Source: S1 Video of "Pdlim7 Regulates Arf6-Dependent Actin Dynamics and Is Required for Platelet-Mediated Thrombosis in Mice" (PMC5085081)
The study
The authors use Pdlim7 knockout mice to test what this protein does in platelets, with clotting and activation assays, imaging of fixed and living platelets, and biochemistry.

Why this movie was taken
To watch F-actin in living platelets as they settle and spread on a glass-bottomed dish. Left panel (+/+): a wild-type platelet. Right panel (-/-): a platelet from a Pdlim7 knockout mouse. The two come from separate recordings (samples dated 5/11/16 and 5/19/16) shown side by side. Both carry Lifeact-GFP (green), a peptide reporter that labels F-actin. Imaging is TIRF-SIM super-resolution with a 100x objective; the methods give one image every 12 s. The printed clock (h:min:s) runs from 0:00:00.452 to 0:07:24.923. Many movie frames are repeats. The authors note photobleaching after 3 to 4 min of illumination. A scale bar is drawn, but its length is not stated for this movie.

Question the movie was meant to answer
How do platelet shape and the distribution of F-actin change over time during spreading, and do they differ between the two genotypes?

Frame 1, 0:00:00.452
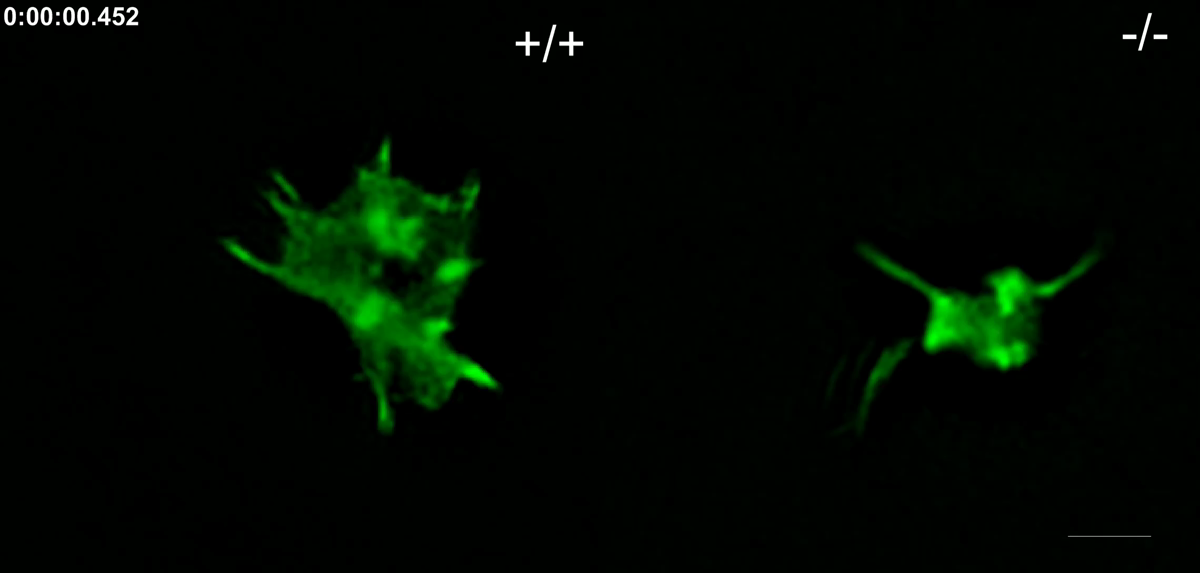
Platelets are small, anucleate cells that stop bleeding by adhering, changing shape and flattening over a surface. On contact, integrins and other receptors signal to Rho-family GTPases. In platelets generally, bundled actin drives out filopodia, Arp2/3-branched actin then fills the gaps with lamellipodia, and actin nodules and later myosin-bearing stress fibres organise the interior. Pdlim7 belongs to a family of PDZ-LIM scaffolds that link other proteins to actin and its partner α-actinin (PMC10754285), and it colocalises with F-actin in resting and spreading mouse platelets (PMC3835322), so the knockout asks whether it tunes that remodelling. Lifeact-GFP reports F-actin, and TIRF restricts the view to the cortex lying close to the glass.

Both platelets are already activated and adherent, but at different stages. The wild-type cell has spread a thin, irregular actin sheet between several short filopodia; its dense internal foci could be actin nodules, and the actin-poor gap between them may be where the granule-rich centre sits or the membrane lifts off the glass. The knockout cell still has a compact body covering about a third of the wild type's area, with F-actin concentrated in clumps at its edge and a few long filopodia. One filopodium looks cut off from the body, probably because its base rises above the TIRF field; the faint parallel lines beside it may reflect movement during SIM acquisition.

Because time since contact may differ between the recordings, this first difference cannot yet be assigned to genotype.

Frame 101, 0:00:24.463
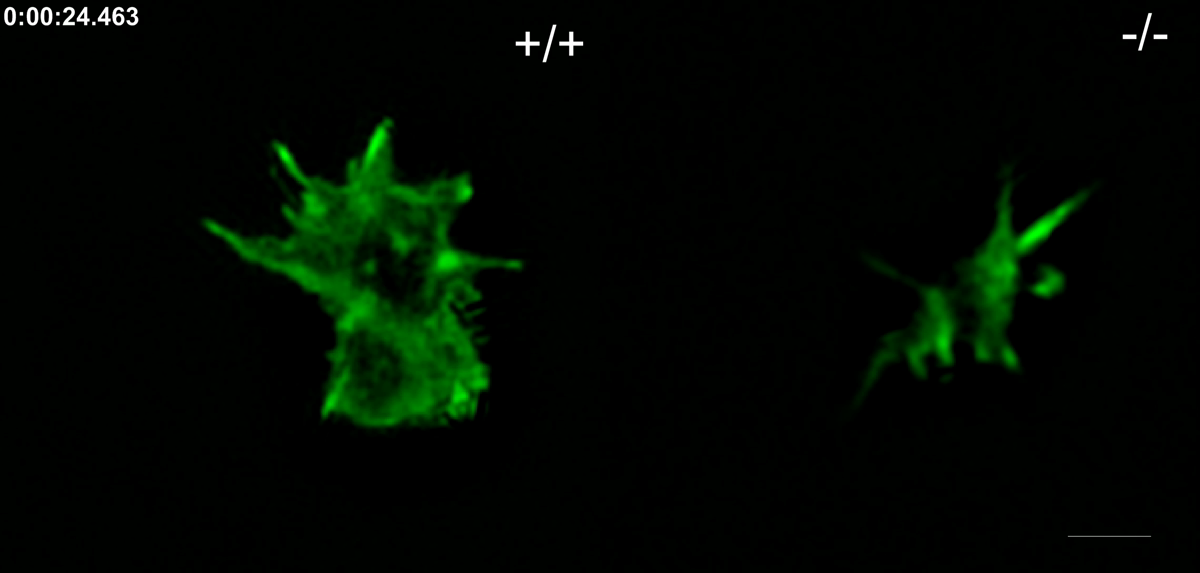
The wild-type platelet is switching from filopodia to lamellipodial spreading at one end. Within 12 s, an actin sheet advances through the gap between two neighbouring filopodia. By 24 s both have merged into a broad lobe with an actin-rich rim, the adjacent flank has begun to push out, and the cell outline is about a third larger. This speed fits Rac-driven, Arp2/3-branched polymerisation against the membrane. The fine stripes at its moving edges probably reflect motion during SIM acquisition. Elsewhere filopodia persist, and one extends from a dense focus that stays at its base. Several other foci fade, perhaps as their actin is remodelled.

The knockout platelet is just as dynamic but does not gain a broad sheet. Its compact F-actin clumps give way to thin, branching strands, then to two lobes with short fingers and a strong new filopodium. Its dimming need not mean actin loss, because the brightest structure sets the display level in every image and its body may also have partly lifted. The separated filopodium appears joined to the body at 12 s, supporting the earlier reading that its base was out of the field.

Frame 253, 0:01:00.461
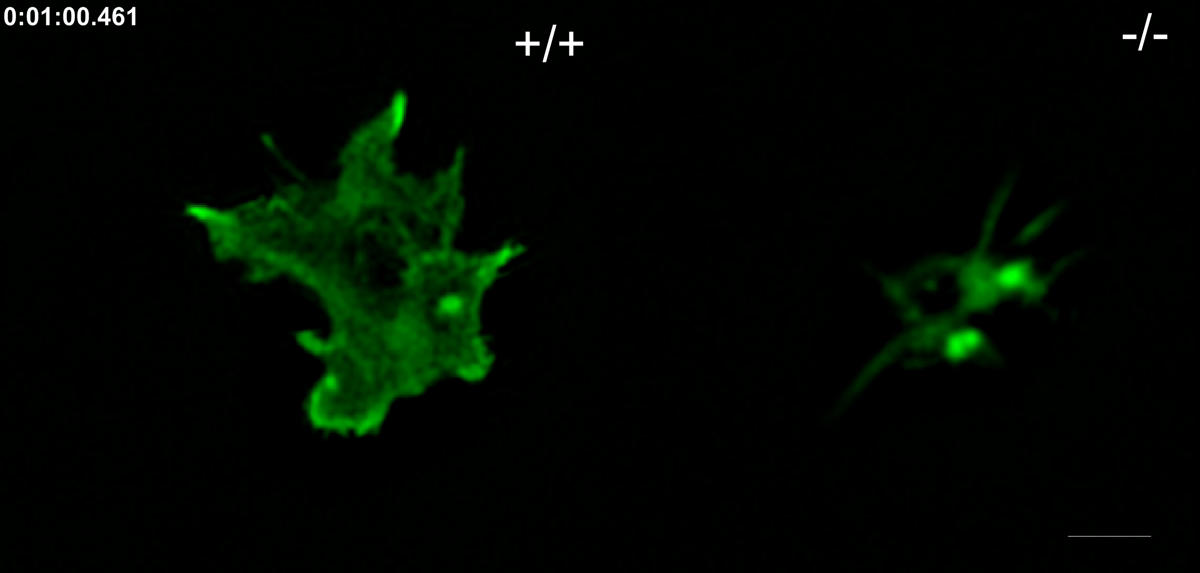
The wild-type platelet is still turning filopodia into sheet, but its edge now pulls back as well as advancing. By 36 s the flank beside the first lobe has pushed out into a rounded lobe. By 60 s the actin sheet has filled in around the side filopodium and widened along another, leaving their tips as corners, while the border between the two lobes has drawn inward. This probably reflects local Arp2/3-driven protrusion alternating with actin disassembly or myosin-driven retraction. The dense focus at the side filopodium's base disappears as sheet fills in there, while another strengthens inside the flank, possibly an actin nodule.

The knockout platelet reorganises without sheet growth. A new filopodium present at 36 s is gone from view by 48 s, and scattered clumps give way to two dense F-actin foci, present at both 48 and 60 s, beside an actin-poor gap edged by thin strands. These could be nodules or thicker edge folds; filopodia remain, though some dim temporarily, perhaps by leaving the TIRF field.

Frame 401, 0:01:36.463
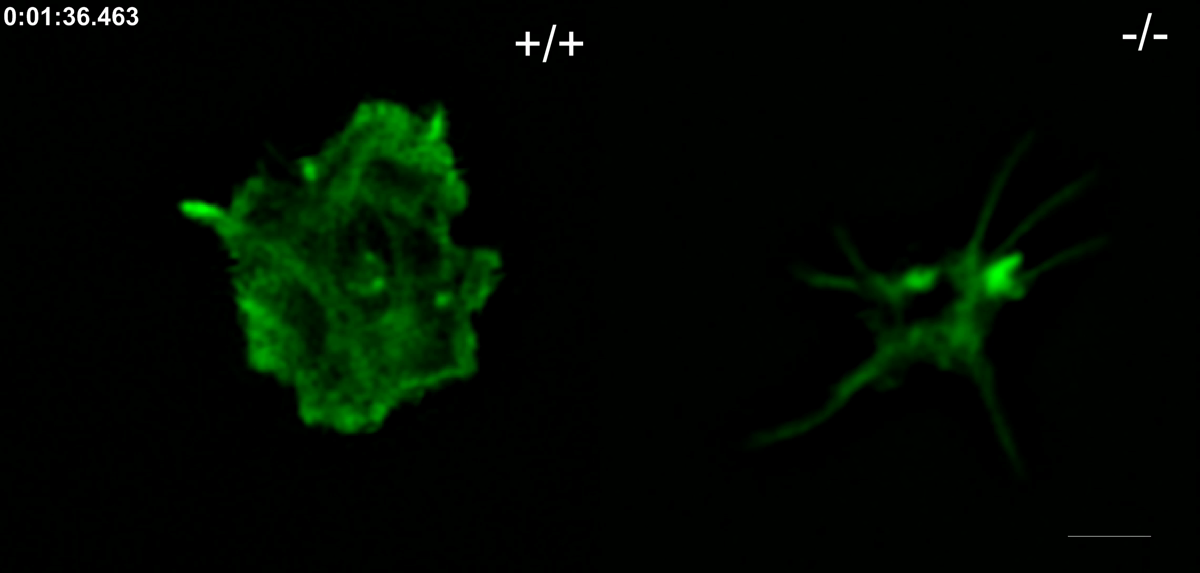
The wild-type platelet completes most of its switch from filopodia to a continuous lamellipodial sheet, and its outline grows by about a quarter. By 72 s, F-actin sheet is filling the gap between two filopodia at one end. By 84 s that end is a broad lobe, and the deep concave flank fills mainly in the next 12 s, leaving a polygonal outline with one prominent filopodium. This burst fits Arp2/3-driven polymerisation using neighbouring adherent protrusions as borders. Small foci and curved strands appear around the actin-poor centre and rearrange between frames, perhaps as nodules forming and dissolving, while the flank focus weakens. Part of the former concave edge seems to remain as an internal actin band.

The knockout platelet instead elaborates filopodia: existing ones lengthen, and others emerge on opposite sides of a still-narrow body. Bundled-actin elongation therefore continues without visible sheet filling. One of the two dense foci disperses by 84 s, while another strengthens across the gap. The contrast is growing, but one cell per genotype with unknown contact times cannot establish cause.

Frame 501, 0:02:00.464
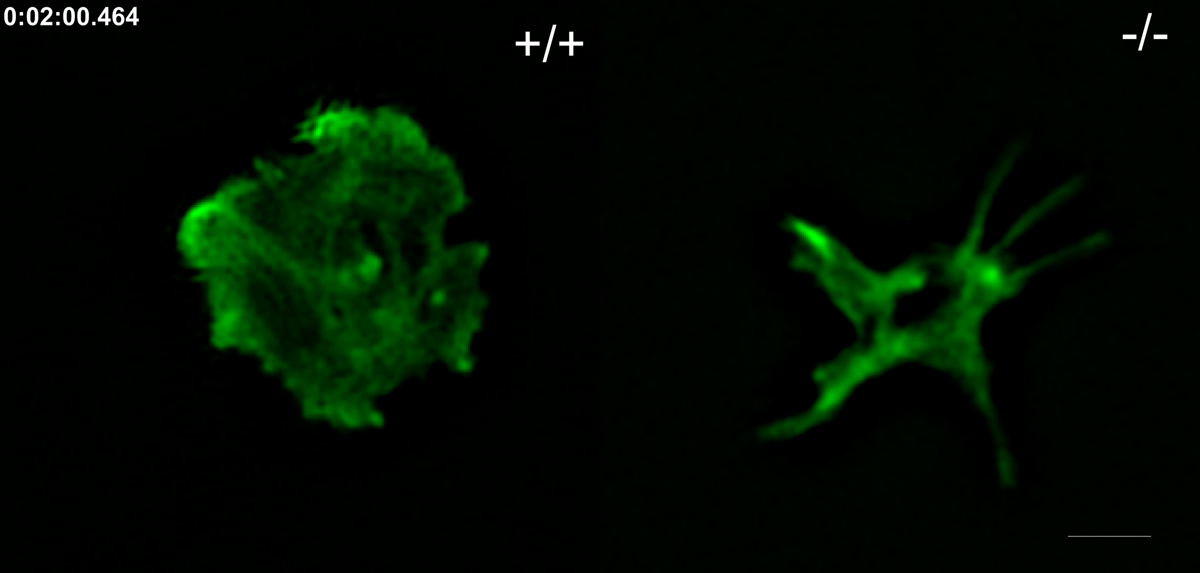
The wild-type platelet now turns its last prominent filopodium into lamellipodium. By 108 s the flank beside it bulges outward, and by 120 s a rounded lobe with an F-actin-rich rim has engulfed the filopodium. This order suggests branched, probably Arp2/3-driven actin spreading along an existing adherent bundle. Farther along the edge, a focus gives way to a tuft of fine bundles and then to a streaky lobe, perhaps a ruffle, though motion during SIM acquisition may add to the streaks. Beside the actin-poor centre, F-actin strengthens into a crescent, then compacts into a focus, while a smaller peripheral focus persists. Both could be nodules, with different lifetimes.

The knockout platelet makes its first clear local sheets. One filopodium broadens into a frayed flap, which by 120 s is a wedge ending in a dense F-actin tip, and the neighbouring arm thickens and gains a side lobe. Limited sheet formation is therefore possible without Pdlim7, which favours delayed or restricted spreading over a complete block. Three filopodia opposite remain unfilled.

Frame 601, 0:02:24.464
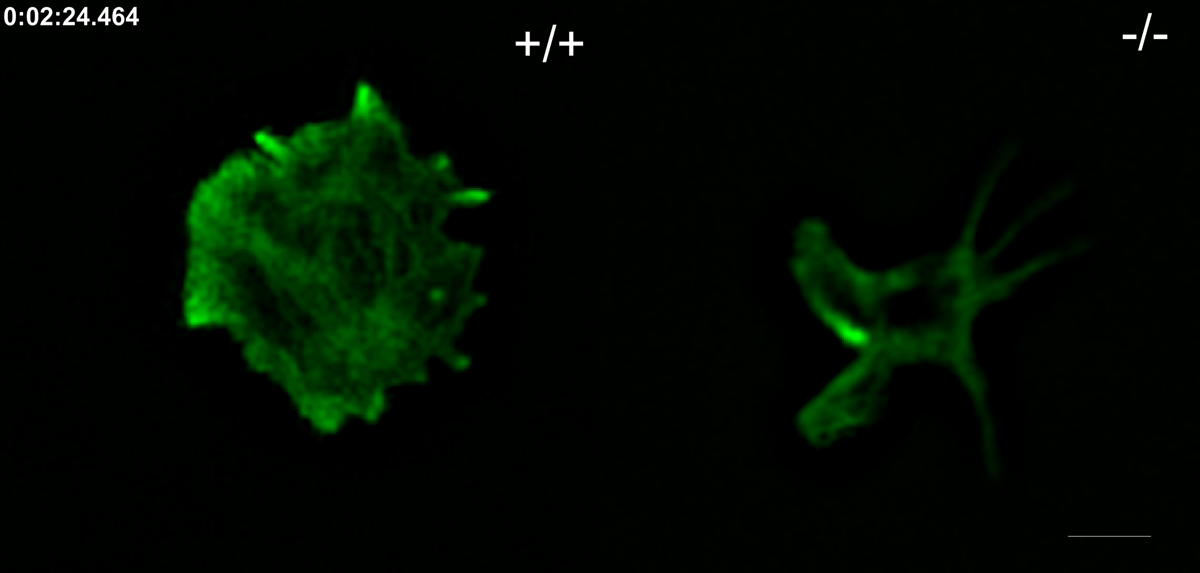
The wild-type platelet is now mainly remodelling its edge, with little net gain in area. By 132 s its rounded end lobe has narrowed to a pointed peak and the flank lobe has become scalloped. By 144 s that flank has smoothed into a broad F-actin-rich sheet with a dense corner, while short, dense spikes project elsewhere. Sheet actin can therefore give way to spikes, perhaps as Arp2/3 networks withdraw around adherent bundles. The central focus has dispersed by 132 s into fine, curved strands, while the small peripheral focus persists, supporting different lifetimes if both are nodules.

The knockout platelet turns its two arms into small sheets without filling the space between them. The wedge curls into a hooked, ruffle-like flap, then a curved strip with a dense band near its base, possibly a fold. The other arm shortens and broadens into a paddle by 144 s. Opposite, filopodia persist; they darken together with the body and the empty background as the new dense band sets the display level, so this is not evidence of actin loss. Spreading remains local.

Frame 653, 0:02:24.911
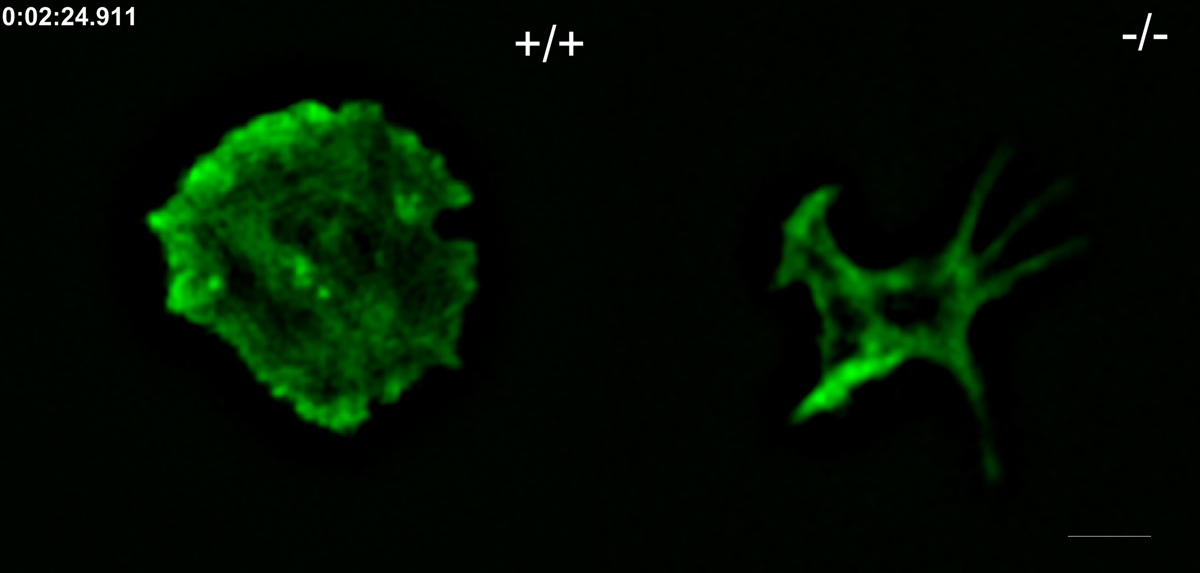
Both platelets have changed too much for the 0.45 s on the clock. The clock probably marks the join to a second recording series, since this offset matches the first frame's, so the true gap is unknown and no rates can be read here.

Across that gap, the wild-type platelet has traded its spikes and peak for a rounded, nearly continuous lamellipodium with an F-actin-rich rim and an outline about 9% larger, consistent with branched actin filling between the spikes. One notch remains between two lobes. Fine F-actin strands now curve around the actin-poor centre, with new foci, possibly nodules, beside it; the small peripheral focus is gone.

The knockout platelet has reshaped its two arms into a pointed flap and a dense, narrow wedge, perhaps by retraction or folding. Thin strands and faint sheet now partly bridge their bases, so filling has begun there. The opposite filopodia keep nearly the same positions, suggesting stable adhesion.

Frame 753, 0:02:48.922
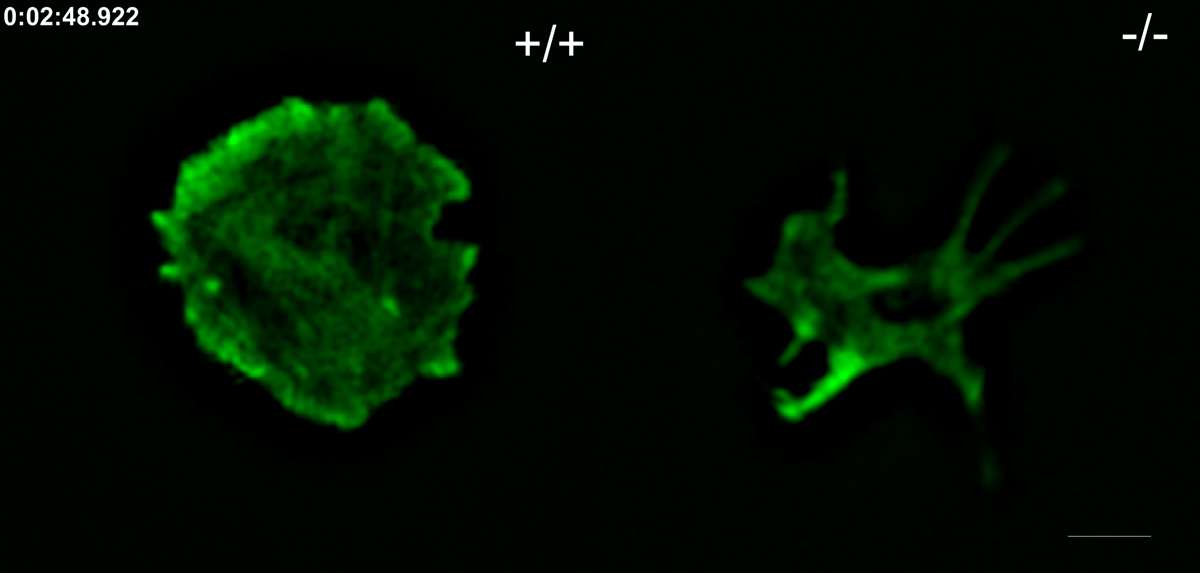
The wild-type platelet has nearly stopped gaining area and is recycling its edge. By 156 s the rim is scalloped with blunt projections; by 168 s much of it is smooth again, and the straight flank has bulged outward while the corner beside it draws back, leaving small spikes. This fits local Arp2/3-driven protrusion balanced by retraction. One notch stays put, perhaps where adhesion or tension prevents filling. The central foci disperse within 12 s while the focus near the retracting corner persists, again showing different lifetimes if both are nodules. A broad internal F-actin band remains, but no clear stress fibres are resolved.

The knockout platelet is now spreading at one end. The pointed flap becomes a scalloped lobe with a finger by 156 s, then a small, multi-cornered sheet that closes the small opening at its base. The dense wedge narrows to a spike, then hooks at its tip. Opposite, three filopodia hold position without filling, but the base of a fourth broadens, suggesting sheet formation is beginning there while its shaft dims.

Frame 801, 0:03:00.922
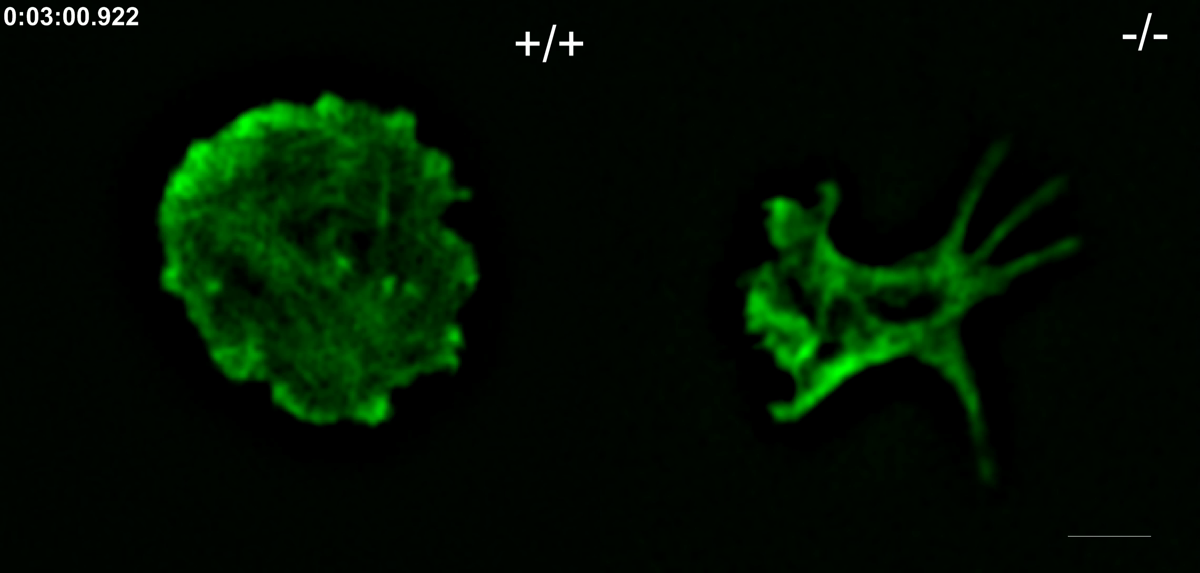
The wild-type platelet keeps recycling its edge, gaining only about 2% in area. The long-lived notch has largely filled, leaving only a small spike and shallow indentation, so whatever held it open was reversible. Spikes on the opposite side are absorbed into smooth rim, while a new notch opens between two lobes, consistent with local Arp2/3-driven protrusion balanced by retraction. New foci appear beside the actin-poor centre, possibly nodules re-forming; the focus near the straight flank persists, though dimmer.

The knockout platelet makes a clear gain in sheet, its outline growing by about 14% within 12 s, nearly all at the spreading end. F-actin fills much of the space between the flap and the dense wedge, so the new margin joins the wedge partway along. This sheet is uneven: strands surround small gaps, and its dense outer margin is crumpled, suggesting ruffling or folding of a poorly anchored edge as it advances. Opposite, the fourth filopodium's shaft is clearly visible again on a tapered base, so its dimming was probably temporary lifting from the TIRF field. The other three remain unfilled.

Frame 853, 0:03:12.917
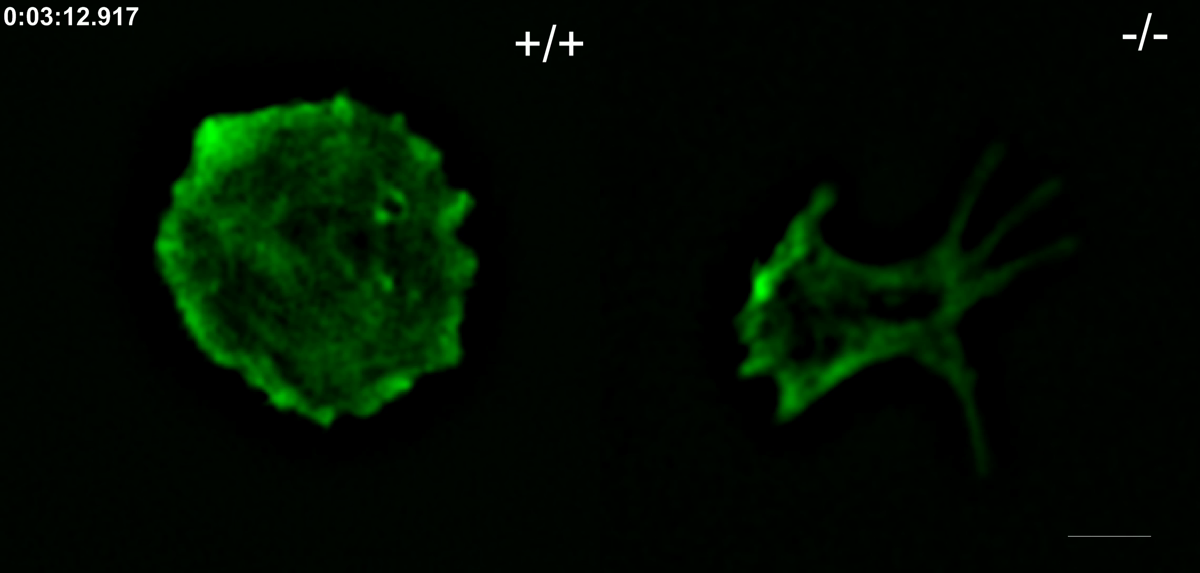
The wild-type platelet completes its sheet around the newest notch. The border between the two lobes has filled into a nearly smooth F-actin-rich rim, while the opposite shoulder sharpens into a dense corner, so local protrusion and retraction still roughly balance. The straight-flank focus is no longer distinct. Beside the actin-poor centre, F-actin now forms a small ring around a dark core. This could be a nodule remodelling, or actin around a membrane pocket or fusing granule; Lifeact alone cannot distinguish these.

The knockout platelet consolidates its recent gain instead of adding area. Its crumpled margin has opened into a continuous, toothed front joining the two arms, with thin F-actin behind it and only a small notch beside the wedge; sheet added near the wedge is matched by withdrawal beside the other arm. The earlier ruffling was therefore reversible, and the arms may anchor the advancing sheet. This strengthens the case for delayed spreading over a complete block. Opposite, all four filopodia remain unfilled; body and background darken with them, so this is display scaling, not actin loss.

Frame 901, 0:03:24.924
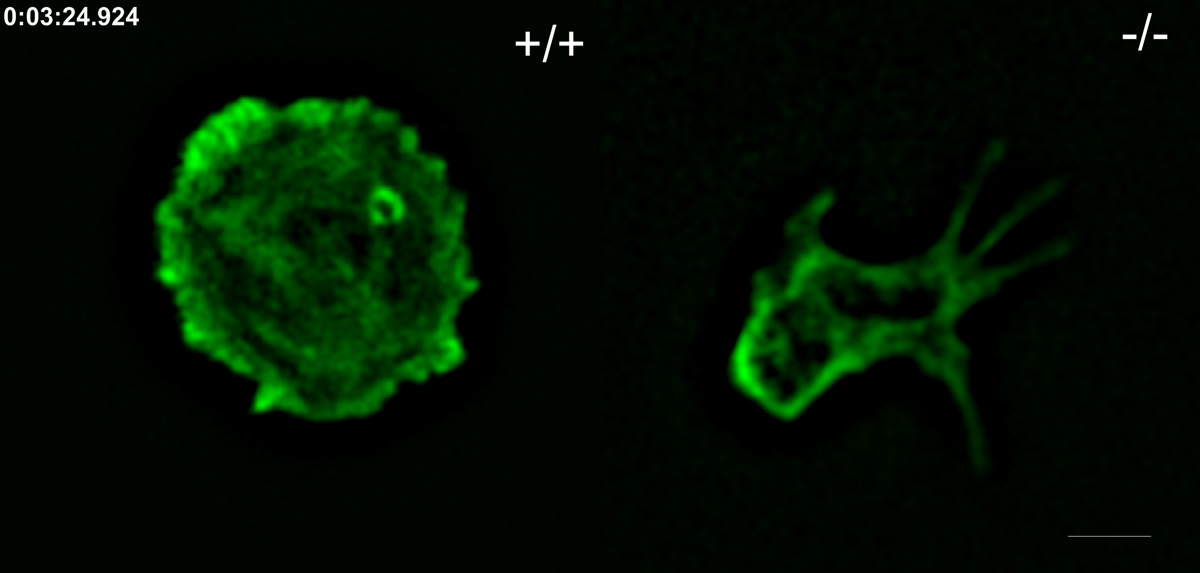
The knockout platelet turns its toothed front into a smooth lobe. Sheet fills the spaces between the teeth and closes the small notch beside the wedge, so the wedge becomes the corner of a continuous, dense F-actin rim. This fits branched-actin filling between anchored projections, as seen earlier in the wild type, but a folded or contracting edge could also make the rim dense. The gain is local: toward the other arm, the dense margin thins and draws in, leaving that arm's tip projecting. Behind the rim, F-actin forms strands around gaps, and the actin-poor space in the body enlarges, perhaps by redistribution or membrane lifting. The opposite filopodia remain unfilled.

The wild-type platelet still recycles its edge at nearly constant area: its dense corner spreads into a scalloped rim, spikes along one side are absorbed, and a new one appears elsewhere. The small F-actin ring persists in place and closes more completely around its core, arguing against a momentary fluctuation, though nodule, membrane pocket and granule fusion all remain possible.

